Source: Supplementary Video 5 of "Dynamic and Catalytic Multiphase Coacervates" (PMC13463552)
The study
The authors build cell-free droplets by mixing three preformed coacervates, each a pair of oppositely charged polymers: polyhistidine (pHis) with polyaspartate (pAsp), polylysine (pLys) with pAsp, and DEAE-dextran with CM-dextran. They study how the coexisting phases are arranged, how pH affects them, and whether the droplets can carry out a chemical reaction. In this design pHis is meant to be concentrated in the inner phase, with the pLys and dextran phases around it.

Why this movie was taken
It is part of the test of ester hydrolysis. The substrate CDFDA is nonfluorescent; its hydrolysis product CDF is fluorescent (green, excited at 488 nm). Green is overlaid on the transmitted-light (DIC) image in grey. Bulk pH is about 5.7, with no added enzyme. CDFDA is 5 µM in the video legend but 20 µM in the methods. One panel; one frame every 30 s from 0 to 900 s (printed clock). Scale bar 10 µm. White arrows were added by the authors.

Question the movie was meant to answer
Does fluorescent product form after CDFDA is added, and if so, when and where relative to the droplet phases?

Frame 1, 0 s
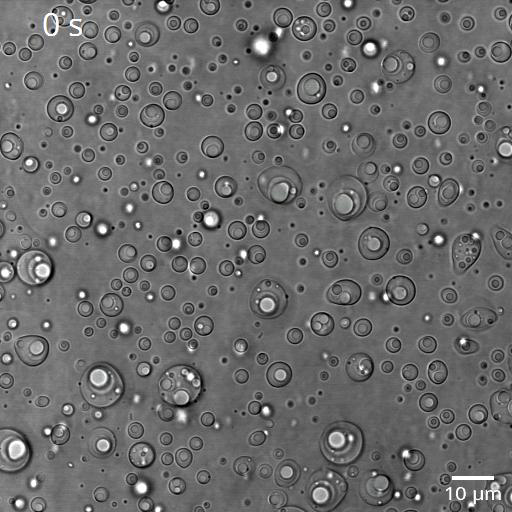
These are cell-free droplets in which three polymer pairs condense by opposite charge but stay mutually immiscible, so interfacial tensions decide which phase wraps which. By design, a pHis/pAsp core sits within pLys/pAsp and DEAE-/CM-dextran phases. At pH 5.7, near the usual imidazole pKa, pHis probably carries enough protonated side chains to pair with pAsp while leaving some neutral imidazoles that could attack an ester. The experiment asks whether this polymer environment cleaves CDFDA without enzyme. Released CDF is anionic and may partition into polycation-rich phases, so its signal will report where product accumulates, not necessarily where it forms.

The phases are already demixed and nested: the largest droplets show an outer body, an intermediate compartment and a dense, off-centre core, while many smaller ones resolve only one inclusion. Several hold multiple separate inclusions, which suggests that coalescence inside them is incomplete. Identifying each layer relies on the design, since no polymer is labelled here. CDF is essentially absent, with at most a trace in a few large cores; the brilliant spots are refractive or out-of-focus droplets in transmitted light, not product. Substrate conversion has therefore barely begun, or its product is still below detection.

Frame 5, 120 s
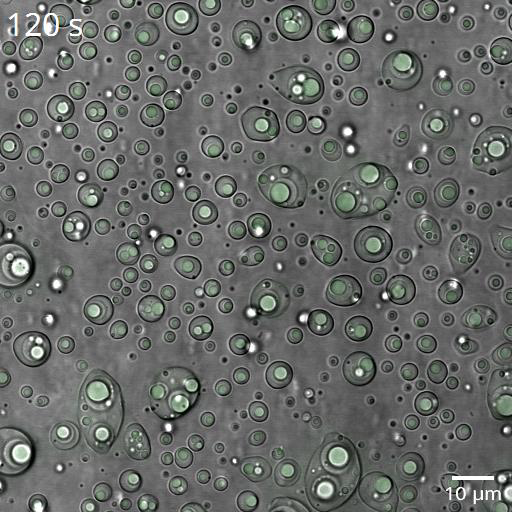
Fluorescent CDF is now accumulating, so ester cleavage is under way without added enzyme. The signal is faint in many cores by 30 s, clear by 60 s, and present in most resolved cores by 120 s, in small droplets as well as large. The outer bodies remain much weaker, and the surrounding solution shows no clear signal. This fits neutral imidazoles of pHis attacking the ester or activating water in the core, as histidine-peptide condensates can do without metal (PMC13194831), with protonated pHis probably helping retain the anionic product. Cleavage elsewhere followed by rapid uptake into the core would look similar, and only a control without pHis could separate catalysis from partitioning.

The droplets are also coalescing from the outside in. Several large neighbours now share one outer body while their cores stay separate, as in the pair that merged between 90 and 120 s. Rounder droplets already go further: one holds two cores at 60 and 90 s and a single larger round core at 120 s, and a smaller one shows a dumbbell core at 90 s. The intervening phases probably have to drain before cores can touch. Several merged bodies remain elongated, suggesting slow relaxation from low interfacial tension, high viscosity or adhesion to the glass.

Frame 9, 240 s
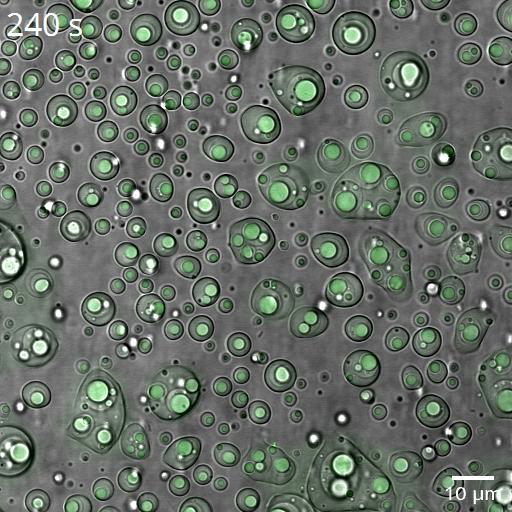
CDF keeps accumulating in the cores, so hydrolysis or product uptake has not yet levelled off. Core signal has more than doubled since 120 s, including in large paired cores that stayed separate, so core fusion alone cannot explain the gain. The outer bodies now carry weak signal but remain far dimmer. A faint haze around some large droplets could be product in a thin wetting film or out-of-focus light.

Core fusion is spreading to more droplets. A three-core droplet resolves to one core by 180 s, and a teardrop-shaped droplet consolidates its inclusions into one round, larger core by 210 s. Elsewhere outer merging still leads: a droplet formed between 210 and 240 s holds several distinct cores. Drainage of the phase between cores probably sets this delay. Persistent straight edges and pointed corners on outer bodies favour pinning to the glass, whereas the enclosed cores stay round.

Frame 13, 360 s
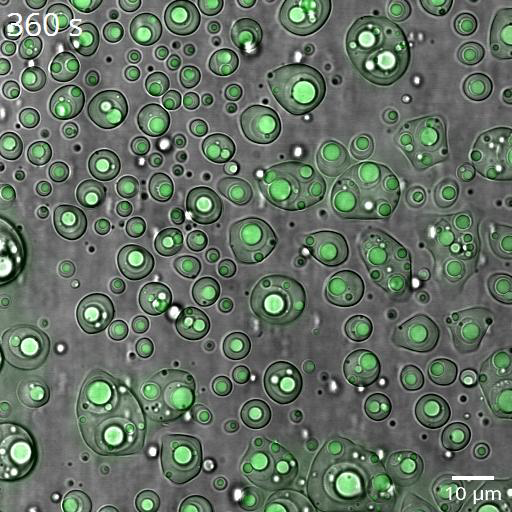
The droplets are now coalescing one layer at a time, from outside to inside. The large elongated pair that joined by 120 s, and had gained a third core by 240 s, takes in a small neighbour by 270 s. Its lower inner compartments then join around several separate cores by 300 s, and by 330 s one main core dominates there. Each interface probably has to drain before the next can fuse, so compartments stay distinct for a while inside a shared body, as in the large pair that joined between 330 and 360 s.

Once a neck opens between two cores, relaxation is quick: two dumbbell-shaped cores at 270 s are round by 300 s. The core phase is therefore liquid, with enough tension to relax within about 30 s, while angular outer bodies persist for minutes, again favouring pinning to the glass.

CDF is still rising about as fast as in the previous two minutes: cores that did not fuse gain over half of their signal since 240 s at nearly constant size. Product formation or uptake thus continues, and fusion or core growth cannot account for it. CDF remains strongly core-enriched through these mergers.

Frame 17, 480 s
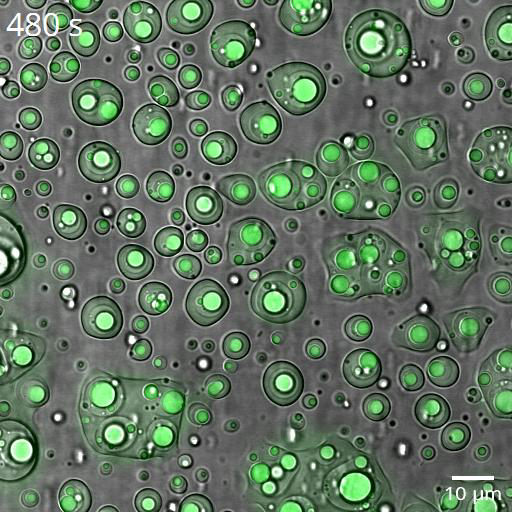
Outer-phase coalescence now outruns core fusion mainly in spread, angular bodies. Three neighbours join into one body by 390 s, with four large CDF-rich cores and a smaller one, yet these cores, several still in their own intermediate compartments, remain separate at 480 s. Two droplets join by 450 s and take in a third by 480 s, forming another many-cored body. Rounder droplets finish sooner: a pair merged by 420 s passes through a dumbbell core to one main round core by 450 s, and a large two-core droplet holds one main core by 420 s. Pinning to the glass probably flattens the spread bodies and holds their cores apart, whereas rounded droplets bring cores together. Contact can still occur in spread bodies: two touching cores at 450 s are one larger core at 480 s.

CDF stays concentrated in cores, and cores that did not fuse still brighten by roughly a quarter between 360 and 480 s, while the outer bodies brighten too. Hydrolysis or uptake therefore continues. The core gain is smaller than in the previous two minutes, but the brightest cores are beginning to saturate the display, so true slowing is uncertain.

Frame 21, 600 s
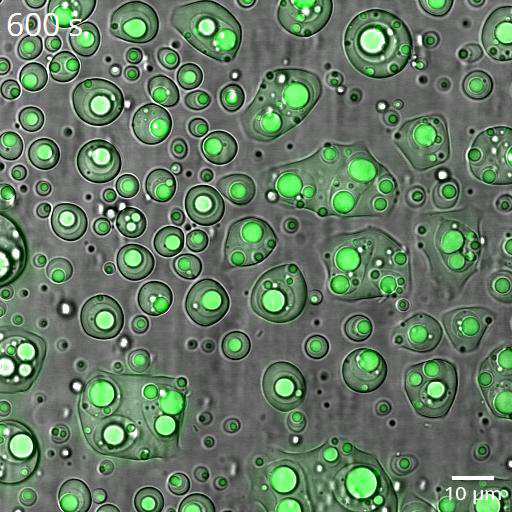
The core phase is now catching up with the outer phase, even inside spread bodies. In the angular many-core body, two neighbouring cores abut by 510 s and are one round core by 570 s. The central droplets join into one body by 540 s, and two of its touching cores become a single, slightly oval core by 600 s. Pinning therefore delays core fusion rather than preventing it.

Contact alone does not set the timing: one adjacent pair in another angular body stays distinct from 480 to 600 s. A thin film of intermediate phase probably still separates them, or they overlap only in projection. Outer merging continues too, with a large pair joining between 570 and 600 s while both cores persist.

CDF is still accumulating. Cores that did not fuse brighten by about a fifth between 480 and 600 s, and the outer phase of a large angular body, which does not saturate, gains nearly a third. Product therefore enters or forms throughout the droplets while staying core-enriched. Fused cores look about as bright as their parents, as expected when product is pooled at similar concentration, though display saturation could hide differences.

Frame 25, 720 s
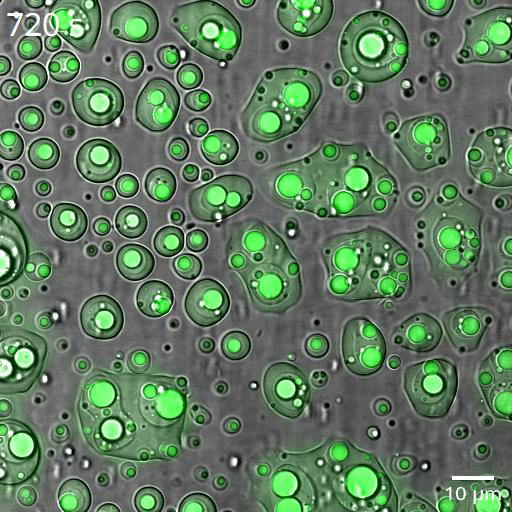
The droplets keep coalescing from the outside in, and one capture now shows the whole sequence. A small droplet beside the large two-core body is absorbed by 660 s. Its core remains separate at first, touches the nearer resident core by 690 s, and is part of it by 720 s. The outer phase therefore opens first, and the core probably waits for the intermediate phase to drain.

Other pairs are still partway through. Two central pairs share outer bodies by 690 s; at 720 s one has adjoining cores, while the other keeps its cores in separate inner compartments. In the large angular body, two cores form an elongated one at 630 s and a round one by 660 s, so the core phase still flows readily. The persistent adjacent pair noted earlier remains distinct, consistent with a trapped film or projected overlap.

CDF is still rising: most cores that did not fuse and are not saturated brighten by roughly a sixth between 600 and 720 s, and the outer phase of the large angular body gains about a fifth. Accumulation is probably slowing but has not reached a plateau. Roughly a third of the core area now saturates the display, so the largest cores can look steady while still gaining product.

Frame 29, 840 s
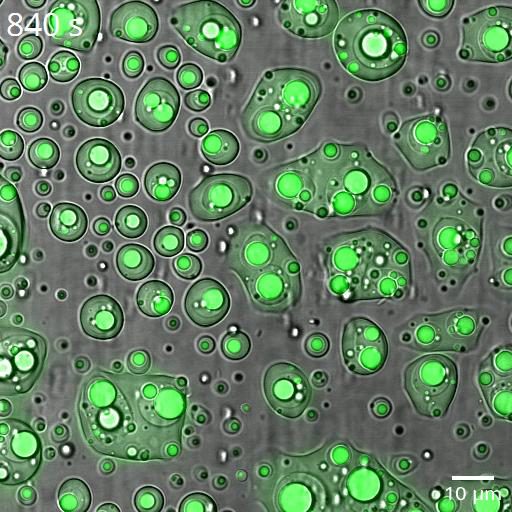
The intermediate and core phases are now catching up with outer-phase mergers that happened earlier. Four core pairs become single round cores: three by 750 s, including the central pair that had adjoining cores, and one in the large lower body by 780 s. In the elongated central body, a small core touches the upper core at 780 s and is part of it by 810 s. That core then shifts toward the lower one by 840 s, and both now appear to share one inner compartment. Fusion of the intermediate phase probably pulled them together, leaving only a thin gap to drain.

Outer merging has not stopped: two neighbours join between 810 and 840 s, each keeping its own core. Some adjacent cores still stay distinct, including two in a large angular body that share an inner compartment and abut from 810 s, so drainage times vary widely.

CDF stays core-enriched. Many cores now look steady because about two fifths of the core area saturates the display, but the unsaturated outer phase of a large angular body still gains about a tenth between 720 and 840 s. Product is therefore still accumulating slowly. Core fusion itself only redistributes product already present.

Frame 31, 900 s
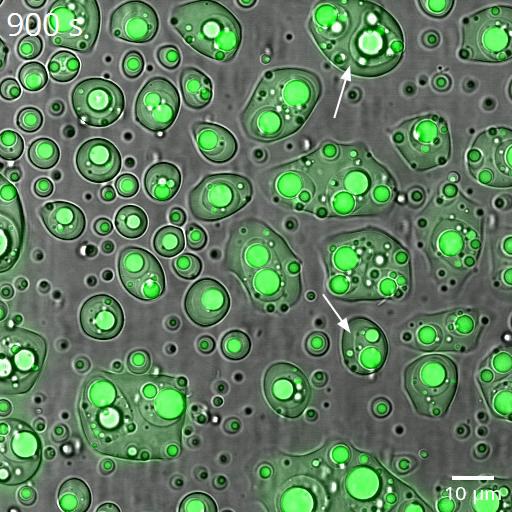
The droplets are still coalescing layer by layer as recording ends, so their architecture has not reached its lowest-energy state, and product is still accumulating slowly. The large pair that was only touching at 870 s shares one outer body by 900 s, with each core still in its own compartment, and a smaller pair has done the same. Core fusion continues too: in the angular body whose adjacent cores had stayed distinct since 480 s, the two become one round core between 870 and 900 s. Contact can therefore last for minutes before the separating film opens. The two cores in the elongated central body sit even closer but remain distinct, probably because the film between them drains slowly.

CDF stays strongly core-enriched, but the outer bodies are no longer negligible: their signal is still edging upward at 900 s, whereas many cores are saturated and cannot show further gain. Overall, the movie shows product appearing within about a minute and concentrating in the presumed pHis-rich core without added enzyme. It cannot separate pHis catalysis there from hydrolysis elsewhere followed by uptake, and it shows no established end to the reaction.

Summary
Three polymer pairs form mutually immiscible liquids, and interfacial tension nests them as a core, an intermediate compartment and an outer body. The core is presumed to be pHis-rich. At pH 5.7, pHis probably offers some neutral imidazoles to cleave CDFDA, and protonated ones that help hold anionic CDF. Histidine-peptide condensates in other work hydrolyse esters without metal (PMC13194831).

CDF was essentially absent at 0 s, faint in many cores by 30 s, clear by 60 s and present in most resolved cores by 120 s. Cores that did not fuse kept brightening: they more than doubled from 120 to 240 s, gained over half again by 360 s, and then gained roughly a quarter, a fifth and a sixth in the next three two-minute steps. Later, about two fifths of the core area saturated the display. The unsaturated outer phase of a large angular body brightened about 1.8-fold from 480 to 900 s, so accumulation had slowed but not stopped.

The droplets coalesced throughout, generally from the outside in: outer bodies joined first, then intermediate compartments, then cores. Rounder droplets fused their cores as early as 120 s, whereas spread bodies kept several for minutes. One small droplet was absorbed by 660 s, and its core fused by 720 s. At 900 s many droplets still held several cores, so the system remained out of equilibrium. Fusion pooled product already present rather than causing its appearance.

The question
The movie answers partly. Fluorescent product does form without added enzyme: it is essentially absent at 0 s, first visible at 30 s, clear at 60 s, when the authors' arrows mark two cores, and widespread by 120 s. It is concentrated in the cores, weaker but steadily rising in the surrounding phases, and little evident in the bulk solution. The 240, 480 and 900 s frames show that this pattern persists through coalescence.

The movie shows where CDF accumulates, not where CDFDA is cleaved; hydrolysis elsewhere followed by rapid uptake would look similar. The core's pHis identity comes from the design. None of the accompanying movies is described as a pHis-free control. In the companion movie with urease, signal appears only after 240 s and is several-fold weaker at 900 s. That fits faster hydrolysis when more imidazole is neutral, if that run begins at lower pH, but pH-dependent CDF fluorescence and different imaging settings could contribute. Without a pHis-free control or calibrated intensity, pHis catalysis is not established, and the apparent levelling of the brightest cores is at least partly display saturation.

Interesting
1. Cores stay separate for minutes inside shared bodies. Some become round within about 30 s of forming a neck, yet one adjacent pair stays distinct from 480 to 870 s before fusing. Drainage of the intermediate phase probably limits mixing, so multiphase droplets could keep core contents separate after outer fusion. The sequence is clear; the cause is moderately likely. Label each polymer, image in 3D and vary intermediate-phase viscosity.

2. Outer bodies become angular and stay so for minutes while enclosed cores remain round. The outer phase probably wets and pins to the glass, which may hold cores apart. I am fairly confident of adhesion, less so of its effect on fusion. Compare passivated glass with suspended droplets.

3. The smallest droplets, and many small inclusions within larger ones, show only weak CDF or none even at 900 s. In the authors' labelled pH-rise movie, many small inclusions carry the same label as the main core, so some here may be small cores that are too thin or out of focus to register fully. Others may lack the core phase or be vacuoles or expelled minor phases. Confidence is low. Polymer labels, z-stacks and uptake of premade CDF would distinguish these.

